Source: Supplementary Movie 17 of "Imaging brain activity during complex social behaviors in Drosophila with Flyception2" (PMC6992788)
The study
The authors build a system that tracks a freely walking Drosophila male by three retroreflective beads on a coverslip over a window in his head, and image labelled neurons at different stages of mating.

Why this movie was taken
It belongs to the recordings of mAL neurons (sexually dimorphic GABAergic interneurons). The male, R25E04-Gal4 driving GCaMP6s (green, brighter when calcium rises) and myr-tdTomato (red, calcium-independent reference), is with the female he has already copulated with. Panels, left to right: arena view (by the convention of the companion movies, blue dot male, red dot female); fly view with the three beads; tdTomato; GCaMP6s; tdTomato with the GCaMP6s/tdTomato ratio in rainbow pseudocolour over the segmented neurons. Head images are rotated so the male faces down. In companion movies a slashed-o marks frames excluded for poor quality. Arena 44 × 40 mm; fluorescence recorded at 50 Hz; playback speed not stated, no clock seen. The full caption was not available; identification rests on file order and text.

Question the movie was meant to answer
After copulation, does the mAL calcium signal change in relation to the male's encounters with the same female, and if so how?

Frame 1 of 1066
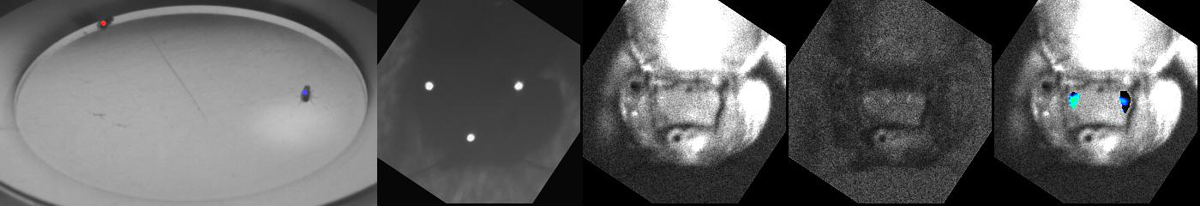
The mAL neurons being filmed are GABAergic, male-biased interneurons on both sides of a male's brain. In earlier work, chemosensory neurons that detect cuticular pheromones, notably when a foreleg taps another fly, drive mAL directly or through ascending neurons such as vAB3. mAL then inhibits P1, the neurons that promote courtship, while vAB3 also excites P1. A female's taste can therefore recruit excitation and inhibition together, with mAL setting the gain on courtship. This male has already copulated with this female, and mating is known to lower courtship drive, so the test is whether meeting her again still engages mAL, and whether the response follows contact. GCaMP6s reports calcium, and dividing by tdTomato helps correct for head movement and focus as he walks.

At the start the pair is apart: by the companion movies' convention, the female is at the arena wall and the male is on the open floor, more than half the arena away. Touch and taste by the foreleg are impossible at that range, though he might still see or smell her. GCaMP6s is dim, and the ratio is toward the low end in both segmented mAL regions, somewhat higher on one side. This is probably a no-contact baseline, but one frame cannot establish resting activity or a true left-right difference.

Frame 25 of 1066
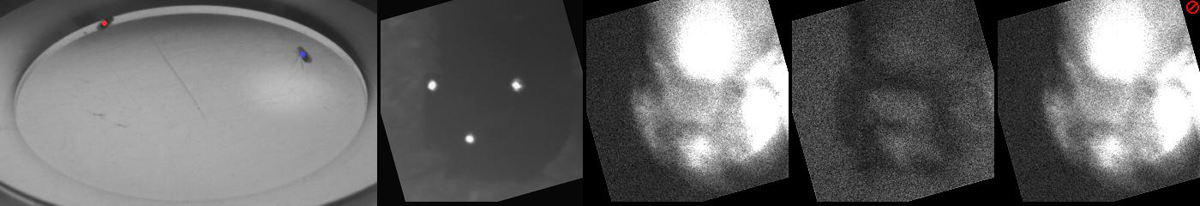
The male is walking without any visible sustained mAL response. He crosses the floor to near the wall and curves toward the female's side of the arena, while she stays put. She remains far beyond foreleg reach, so the gustatory route into mAL still has no contact with her to report. The turn could be early orientation toward her by sight or smell, or ordinary exploration along the wall; P1 is not imaged, so courtship drive cannot be read from the path.

In the usable frames the GCaMP6s/tdTomato ratio stays mostly low and wavers without a trend, which supports the no-contact baseline. One side reads higher each time, so the asymmetry is more than a single-frame accident, but uneven tdTomato-channel background across the head could produce it. As he turns, the brain blurs and the current frame is excluded, so its missing ratio is not mAL silence.

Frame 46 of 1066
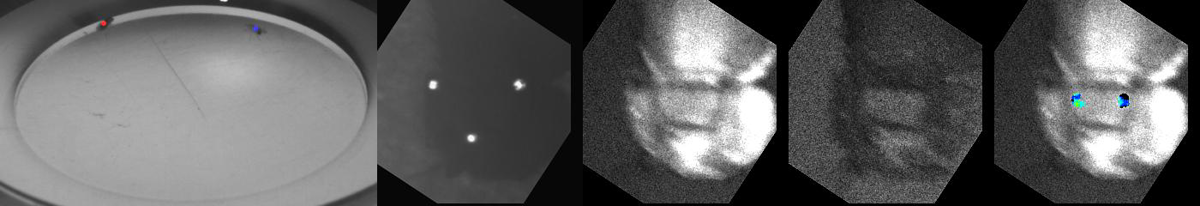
The male closes part of the gap to the female without a sustained calcium rise in mAL. He walks along the wall toward her, slowing slightly near the end, while she stays put, and he remains several body lengths beyond foreleg reach. If contact pheromones are the main drive onto mAL, this is what to expect: seeing or smelling her at this range, if he does, is not enough to recruit these neurons detectably. His continued path toward her makes orientation somewhat more plausible, but wall-following would produce the same track.

In usable frames, the GCaMP6s/tdTomato ratio stays low on both sides. Brief higher values on the usually higher side cover only a few pixels of a segmented area that itself changes size and shape, so they are probably noise rather than mAL firing. Two sampled frames midway are excluded, so a short transient there could have been missed.

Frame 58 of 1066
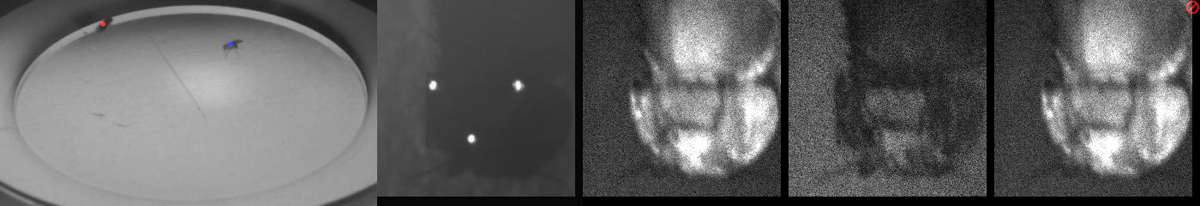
The male breaks away from the wall and turns out onto the floor, and mAL still gives no clear calcium response. Leaving the wall argues against pure wall-following, but this is not a direct approach either: his path cuts across the arena and only slightly shortens the gap to the stationary female. He stays several body lengths from her, so her contact pheromones cannot yet reach his foreleg taste neurons. His choice of path is probably being made without a strong contact-driven signal from mAL.

In the one usable sample after the turn, the GCaMP6s/tdTomato ratio is still in the lower part of the scale, but the usually lower side has come up close to the other. The tdTomato-channel glow over the neighbouring eye falls as he turns, so the change fits the earlier suspicion that uneven background lowers that side's ratio; a small one-sided calcium rise is less likely but cannot be excluded. The current frame is excluded, so mAL is unread here.

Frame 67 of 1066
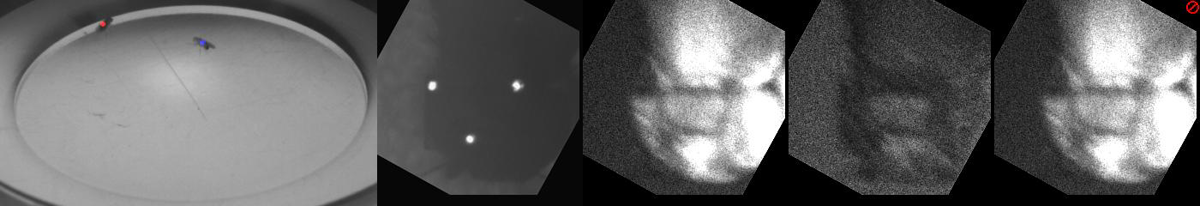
The male bends his path toward the female, with no sign that mAL is driving or answering the turn. His body swings steadily round until he points roughly at her and walks her way, so the excursion from the wall now looks more like the start of an approach than a crossing of the arena. Visual or olfactory orientation would explain this, though she sits at the wall and he could simply be returning to it. She stays put, still several body lengths beyond foreleg reach, so contact pheromones cannot yet engage mAL through taste.

In the two usable samples, the GCaMP6s/tdTomato ratio stays in the lower part of the scale, and the usually lower side falls back after its brief rise. It does so as tdTomato-channel glow over the adjacent eye becomes intense, which strengthens the case that uneven background causes much of the asymmetry rather than one-sided mAL activity. The current frame is excluded, so mAL activity at this heading is unread.

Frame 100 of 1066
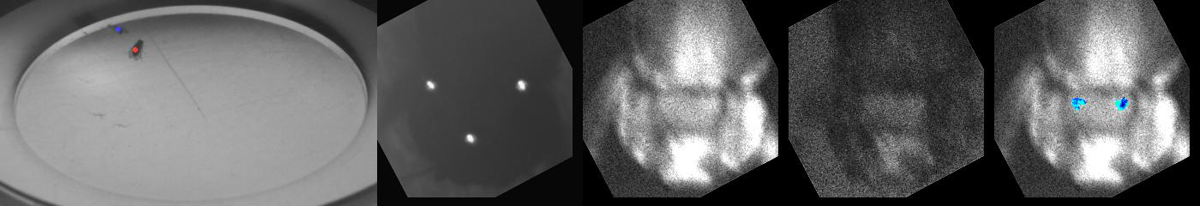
The male reaches the female at the wall and she escapes with what looks like a jump, yet mAL shows no large calcium rise just afterwards. His path runs steadily to her place, so approach is now a better reading than a simple return to the wall. When the leading end of his body is within about a quarter of a body length of her, she leaves the wall abruptly. For one sampled frame she is seen on neither wall nor floor, and both tracking dots fall on him; she then appears on the floor with both wings spread and ends just over a body length away. He stops at the wall. A foreleg tap may have triggered her escape, but contact is not resolved, and a looming approach could startle her too. Avoidance of the male would fit a mated female.

The frame in which she is missing is excluded, but the sampled frames just before and after it are readable, and the GCaMP6s/tdTomato ratio is low on both sides in each. A fast, strong mAL response should have begun to show; a slower one could still be building, because GCaMP6s is sluggish. The usually lower side draws closer to the other, but GCaMP6s itself hardly changes there and tdTomato-channel glow over the adjacent eye has shrunk, so background explains this better than activity.

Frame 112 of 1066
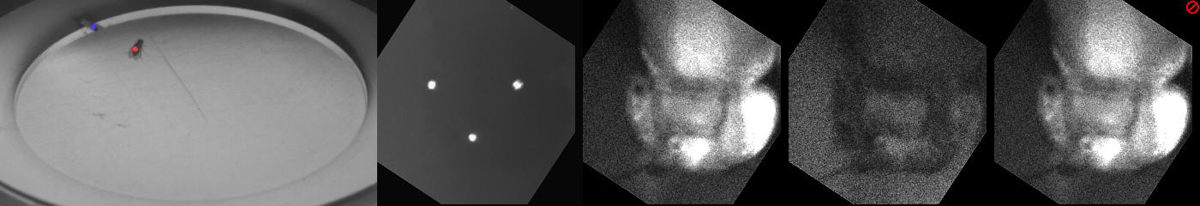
The male does not turn the encounter into courtship: after a brief halt he continues along the wall away from the female, while she folds her wings and stands still where she landed. The gap widens from just over one to roughly two body lengths. Her escape was brief, and she does not keep retreating, so continued flight is not what prevents him from following. Lowered courtship drive after mating would explain it (post-copulation courtship inhibition, PMC9439213), as would inhibition of P1 or simple resumed exploration.

mAL shows no response that stands out from its scatter. Just after the jump the GCaMP6s/tdTomato ratio edges up on both sides, reaching the middle of the scale in a few pixels, as a weak contact response would. But the head is in much sharper focus then, and GCaMP6s in both regions stays about as bright, relative to the brain beside it, as it was on the approach. The side beside the glowing eye then falls back and is lost from the segmentation, while the other returns to its usual level. If contact was made, it left no strong mAL response this soon after. The current frame is excluded, so mAL is unread now.

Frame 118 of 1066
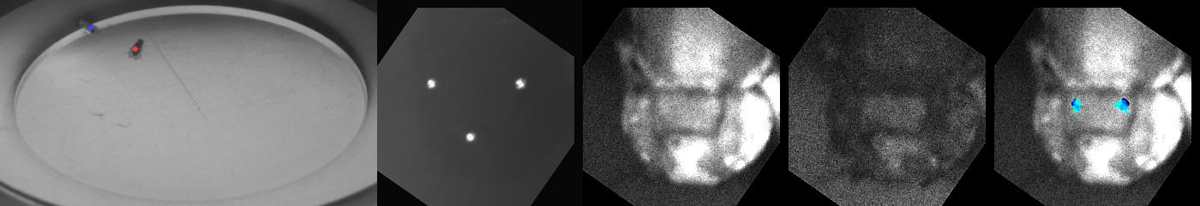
The male has almost stopped at the wall, and mAL stays near its earlier low level. He barely shifts while the female stands still roughly two body lengths away, too far for foreleg taste, and he does not turn back to court her. Halting without re-engaging fits low courtship drive after mating, but a pause in exploration would look the same.

With him nearly still, the sampled frames after the excluded one are usable, and the GCaMP6s/tdTomato ratio remains in the lower part of the scale on both sides. The slight rise after the pass has therefore not grown into a sustained response, which weakens the idea that contact calcium was still building; a brief, weak transient remains possible. The side beside the glowing eye begins lower, then nearly matches the other. Its lowest pixels lie along the edge facing that eye, as uneven tdTomato-channel background would predict, so I would not read this recovery as mAL firing.

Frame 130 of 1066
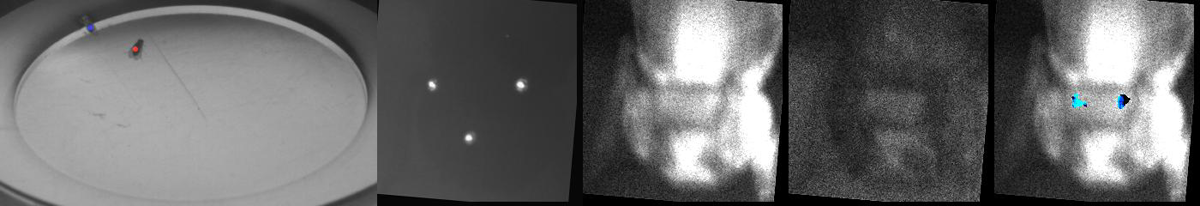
The male swivels on the spot at the wall, and mAL gives no sign of being recruited as he does so. He turns about 25 degrees, mostly in one quick swing followed by slower adjustment, from lying obliquely to the wall with his head leading to pointing almost straight up it, while his position barely shifts. The female stays still, roughly two body lengths away and out of foreleg reach. She is behind and to one side of him throughout, so this is not orientation toward her; scanning, probing the wall or the start of a change of course would fit better.

The GCaMP6s/tdTomato ratio remains low on both sides. On the side beside the glowing eye it dips, recovers, then falls again, with the lowest pixels spreading inward from the eye-facing edge as the glow reaches closer and the head blurs. GCaMP6s there holds its level while the tdTomato-channel signal climbs, so this is background rather than mAL being silenced. No delayed contact response has appeared.

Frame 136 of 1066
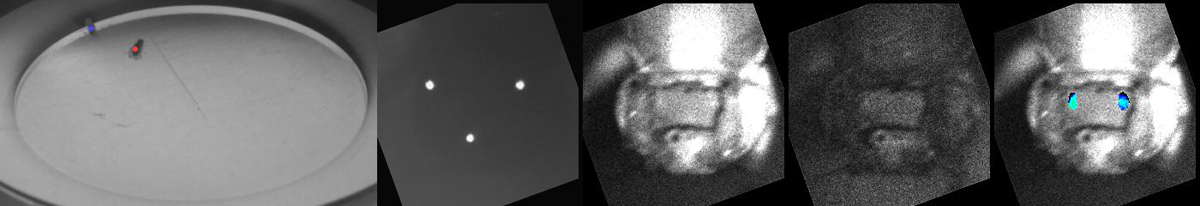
The male stays in place at the wall and turns a little further on the spot, and mAL is still not visibly recruited. The turn is slow at first and then quicker, roughly twenty degrees in all judging by how far the head images are rotated to keep him facing one way. He takes no steps toward the female, who stands still about two body lengths away, so taste still cannot reach mAL through his forelegs.

The GCaMP6s/tdTomato ratio ends low on both sides even though the head comes into its sharpest focus of this pause. The low readings are therefore unlikely to be only blur hiding a strong response. A few pixels on the side away from the glowing eye rise just beforehand but do not persist. The eye-side region partly recovers as the glow recedes, again fitting background. Low ratios in sharp focus slightly weaken focus alone as the cause of the bilateral rise after the pass, so a brief contact response remains possible.

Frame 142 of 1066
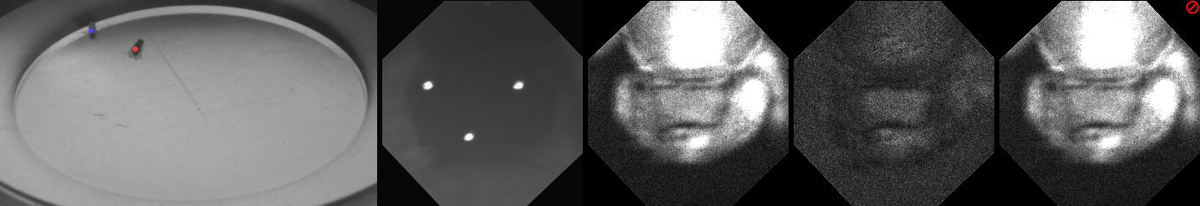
The male keeps turning on the spot in the same sense, and whether mAL responds cannot be read through most of the turn. By the rotation needed to keep his head facing one way, he swings about 40 degrees further in a nearly steady sweep, taking his head past the point of facing straight up the wall. He does not step away, and the female stays still about two body lengths off, so mAL still gets no foreleg taste of her. She remains behind and to one side of his line of travel, so the turn does not yet point him at her. Added to his earlier swivels, it begins to look like one slow reversal of course rather than repeated scanning.

The ratio is readable and low as the turn begins, then the frames during the main swing are excluded, probably because turning and refocusing disturb the segmentation. GCaMP6s shows no obvious paired brightening where mAL was segmented, which argues against a very large response. Without the ratio, though, a modest rise during the turn would be missed.

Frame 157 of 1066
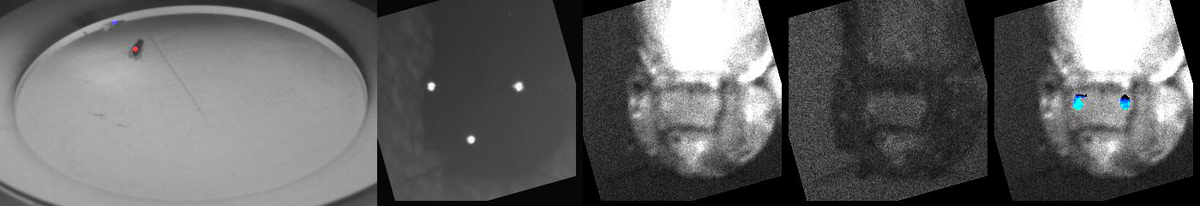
The male ends his pause and walks along the wall toward the female's side, still without visibly recruiting mAL. He swings smoothly round by about 60 degrees, fastest at first, until he lies along the wall, stepping forward as he turns. This makes the earlier swivelling look at least partly like preparation to walk off, rather than pure scanning. He is drawing level with the stationary female but not heading straight at her: they remain roughly two body lengths apart, so resumed wall-following is as plausible as renewed interest, and foreleg taste still cannot engage mAL.

The GCaMP6s/tdTomato ratio is readable again and low on both sides, even in sharp focus right after the excluded stretch. Because GCaMP6s decays slowly, a strong response to the earlier swing would probably still show. The eye-side region dips and recovers while its partner barely changes. The lowest pixels now lie mainly on the posterior edges, nearest the intense tdTomato-channel glow behind the head, so background is probably not from the eye alone.

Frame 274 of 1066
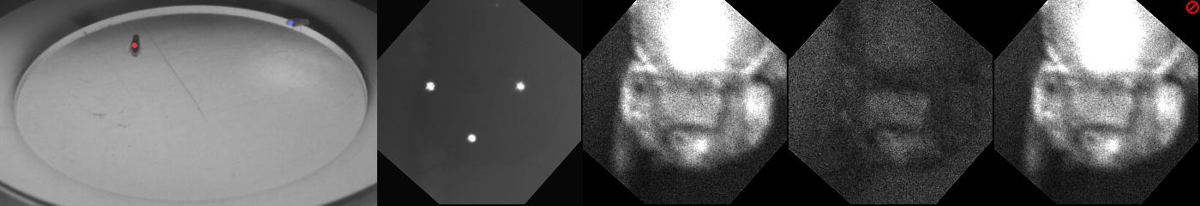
The male passes up a second chance to court: he walks along the wall behind the female and keeps going, until she is far out of foreleg reach. At their closest he remains roughly two body lengths away and does not turn toward her, so this now reads as wall-following rather than renewed interest. She turns slightly as he passes, then stays put, so her fleeing does not explain his leaving; probably his courtship drive is low after mating.

mAL shows no clear paired response to this near pass, as expected if recruiting it requires contact. On the side away from the glowing eye, the GCaMP6s/tdTomato ratio edges up and stays patchily raised, with some pixels at mid-scale, while the eye-side region falls, then partly recovers as the nearby tdTomato-channel glow recedes. A weak one-sided rise is possible, but shrinking segmentation and background make it unreliable. One intermediate frame and the current one are excluded.

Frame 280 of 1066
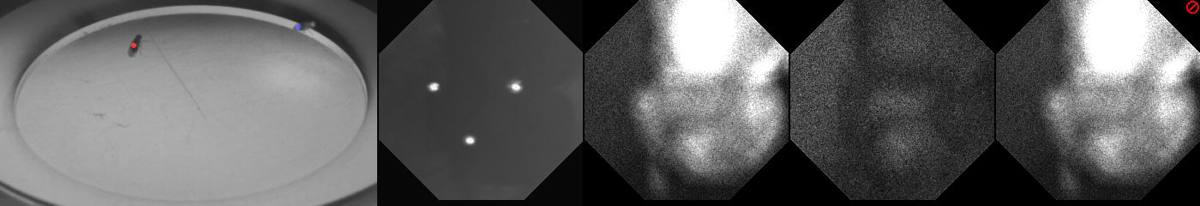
The male keeps walking slowly along the wall, away from the female, and mAL shows no paired response. Nearly half the arena now separates them, so his forelegs cannot taste her. She only pivots slightly on the spot late in the interval, and he neither turns nor stops, so her movement does not visibly rekindle courtship at this distance.

In the sharpest frame, the GCaMP6s/tdTomato ratio is low on both sides, which weakens the possible one-sided rise in the last note. One frame later, as the head starts to blur, the side away from the usually glowing eye reaches mid-scale in a few pixels while the other side falls, then partly recovers. GCaMP6s decays slowly, so such an abrupt fall is unlikely to be mAL shutting down. Changing focus and tdTomato-channel background probably move the two sides apart. The current frame is excluded, so mAL is unread during her latest position.

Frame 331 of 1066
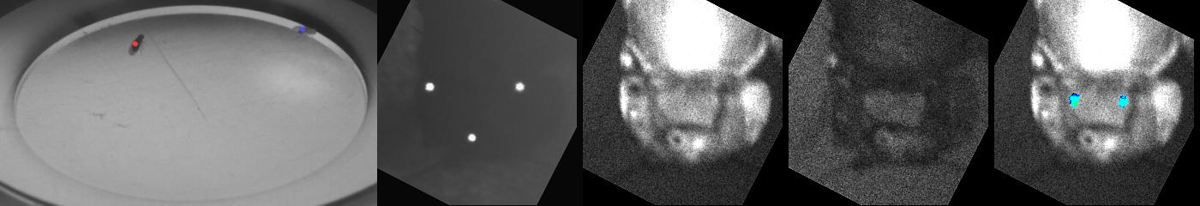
The male stops walking at the wall, far from the female, and mAL stays near its low baseline on both sides. He hardly changes place but swivels on the spot, with the quickest swing about midway and another change of heading soon after. She stays put, nearly half the arena away, so his forelegs cannot taste her. As in his earlier pause, he could be scanning or reorienting, and no pursuit follows.

By the end, with the head in much sharper focus, the GCaMP6s/tdTomato ratio is low and closely matched on the two sides, which further supports imaging artefact rather than lasting one-sided mAL activity. The very low values on one side early on are not silenced neurons: the segmented patch has jumped to the edge of the head near the eye, and it returns to the brain afterwards. Earlier one-sided dips may therefore include segmentation error as well as tdTomato-channel background. The sampled frame during the fast swing is excluded, so a brief, weak response then could be missed.

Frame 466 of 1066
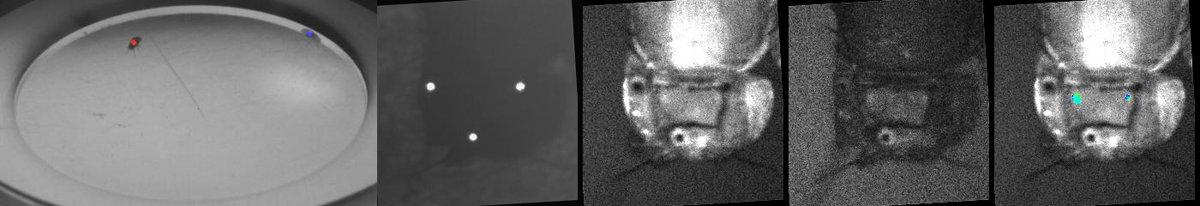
The male settles into a long rest at the wall, and mAL stays at its low baseline. Early on he turns about 25 degrees and shifts slightly along the wall, then holds almost the same place and heading. Nearly half the arena away, the female pivots sharply and then turns further without leaving her spot. He does not orient or walk toward her, so her movement at this range does not visibly restart courtship, and his forelegs have no pheromone to report.

This is the cleanest no-contact baseline so far: he is still, his head is in sharp focus, and all the sampled frames are usable. On the better-segmented side the GCaMP6s/tdTomato ratio stays low, with a few higher pixels that come and go, including at the end. The other side shrinks to a handful of scattered values, so it is poorly sampled rather than silenced, and a small one-sided change there would be missed.

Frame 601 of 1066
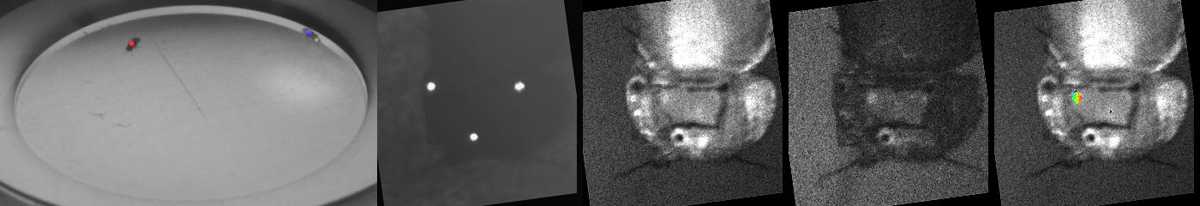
The male keeps resting at the wall, turning only a few degrees, while calcium climbs in the mAL cluster on one side of his brain. The female stays nearly half the arena away, so his forelegs cannot taste her and contact did not trigger the rise. The GCaMP6s/tdTomato ratio there creeps up and then moves to mid to high scale, with a short dip, which is far more persistent than earlier flickers.

The rise is in GCaMP6s itself, by a little over a tenth across the interval, while tdTomato at the same spot slips by only a few percent; together they raise the ratio by about a fifth. It is confined to a compact spot at the cluster: the brain beside it does not brighten, and the head is still and well focused. Loss of tdTomato or a general change in background is therefore a poor explanation, though a small shift of the cluster in the focal plane could add to it. The opposite region is poorly segmented, but GCaMP6s at the matching site shows no comparable climb, so the change is mainly one-sided.

Such a slow, ramping rise fits tonic activity set within the brain, or a response to distant sight or smell. He shows no matching change in behaviour. A rise of this kind with no contact means that a modest rise near the female would not by itself demonstrate contact.

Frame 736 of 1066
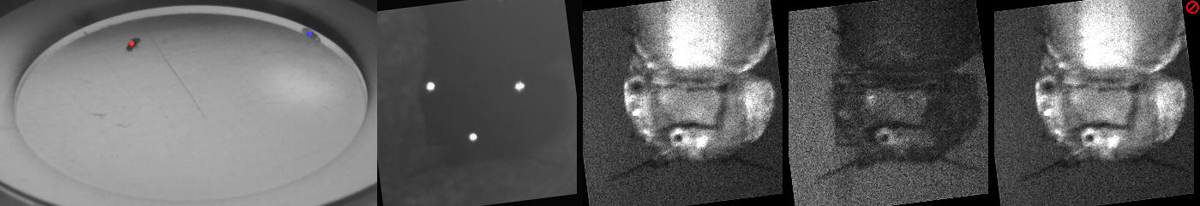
Both flies rest, and calcium in the raised mAL cluster climbs further before levelling off. The male holds his place and heading at the wall and the female does not move, nearly half the arena away, so no pheromone contact or visible change in her behaviour accounts for it. The rainbow display stays at mid to high scale with dips, but GCaMP6s at the cluster gains roughly another tenth, mostly early in the interval, and then holds. The GCaMP6s/tdTomato ratio reaches about a third above its level at the start of his rest.

A foreleg tap would be expected to give mAL a transient that decays. A ramp leading to a plateau fits tonic activity better, perhaps set by internal state. The raised signal remains a compact bright spot in GCaMP6s, on a still head, with the brain beside it nearly unchanged, so motion, uneven background or a shifted tdTomato level are poor explanations. The opposite cluster is nearly lost from the segmentation but can be located in GCaMP6s, and it stays about level. mAL activity is therefore strongly unequal between the two sides; what this does to P1 cannot be seen.

Many frames, including this one, are excluded although they look as sharp and still as the others, so failed segmentation is probably the cause.

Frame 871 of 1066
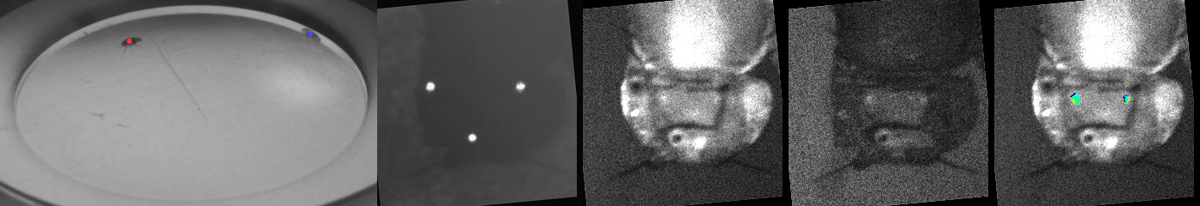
The raised mAL calcium peaks and then falls back part of the way, with no change in the resting male's behaviour to match. He keeps his place and heading at the wall. Early in the interval GCaMP6s at the cluster drops by about a tenth within a few frames, alongside a slight blur of the head, and stays down after focus returns; it then declines slowly to mid-scale. tdTomato at the same spot keeps its level, so the decline is in the calcium signal, although a small head movement may sharpen the first step.

The female pivots on the spot by about 30 degrees and then holds still, nearly half the arena away. The fall begins just before she turns, so her movement did not cause it, and no rise follows her turn. Sight of her moving at this range probably does not recruit mAL strongly, and foreleg taste remains impossible.

The opposite region grows from stray pixels to a small patch, and GCaMP6s there edges up by several percent as the first side declines. This hints that the two sides vary separately, but the change is small and focus is slowly drifting, so it is not yet secure.

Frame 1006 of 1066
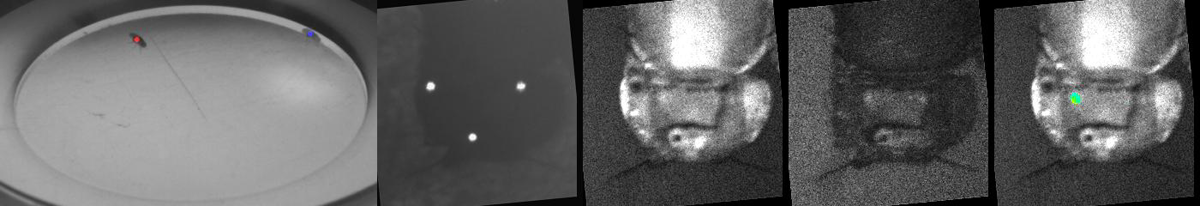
The resting male's mAL signal stops falling and fluctuates at a level above the one he began his rest with. He keeps his place and heading at the wall. On the better-segmented side the GCaMP6s/tdTomato ratio reaches its low early in the interval, recovers with a few high pixels, and then eases again. GCaMP6s at the cluster follows the same course, a swing of under a tenth, so slow variation in tonic activity is a reasonable reading.

The recovery overlaps a large pivot by the female, who swings by roughly 120 degrees and shifts slightly toward him but stays nearly half the arena away. GCaMP6s had already begun to recover before she turned, and her earlier pivots brought no clear rise, so I would not call it a response to seeing her. Foreleg taste cannot explain it.

The opposite region is often nearly lost from the segmentation, but GCaMP6s at its site holds slightly higher than earlier in his rest. A weak rise on that side is possible; slow focus drift could also produce it. He shows no renewed courtship.

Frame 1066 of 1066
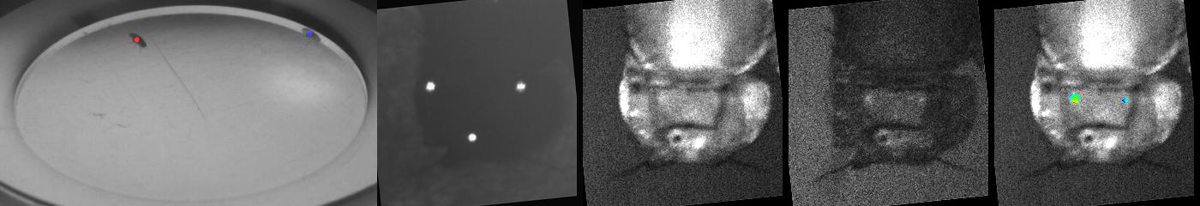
The movie ends with mAL in the resting male at a mid-scale level and no event to drive it. He holds his place and heading at the wall and the female stays still, nearly half the arena away, so foreleg taste is absent. On the better-segmented side the GCaMP6s/tdTomato ratio only flickers, and GCaMP6s remains about a tenth above its level at the start of his rest, so most of the earlier rise has subsided. The opposite patch still mostly reads low in the display, yet GCaMP6s at its site has also crept up by about a tenth. A weak late rise on that side is therefore possible, though tdTomato there has risen a little too, which points partly to focus.

No clear mAL response was locked to the female. Her escape from the male left the ratio low on both sides, and her later movements at long range brought no distinct rise. The longest elevation came at rest, far from her, in one cluster, and is best read as slow tonic activity of unknown cause. He never visibly resumed courtship, but with P1 unrecorded, this cannot be assigned to mAL inhibition.

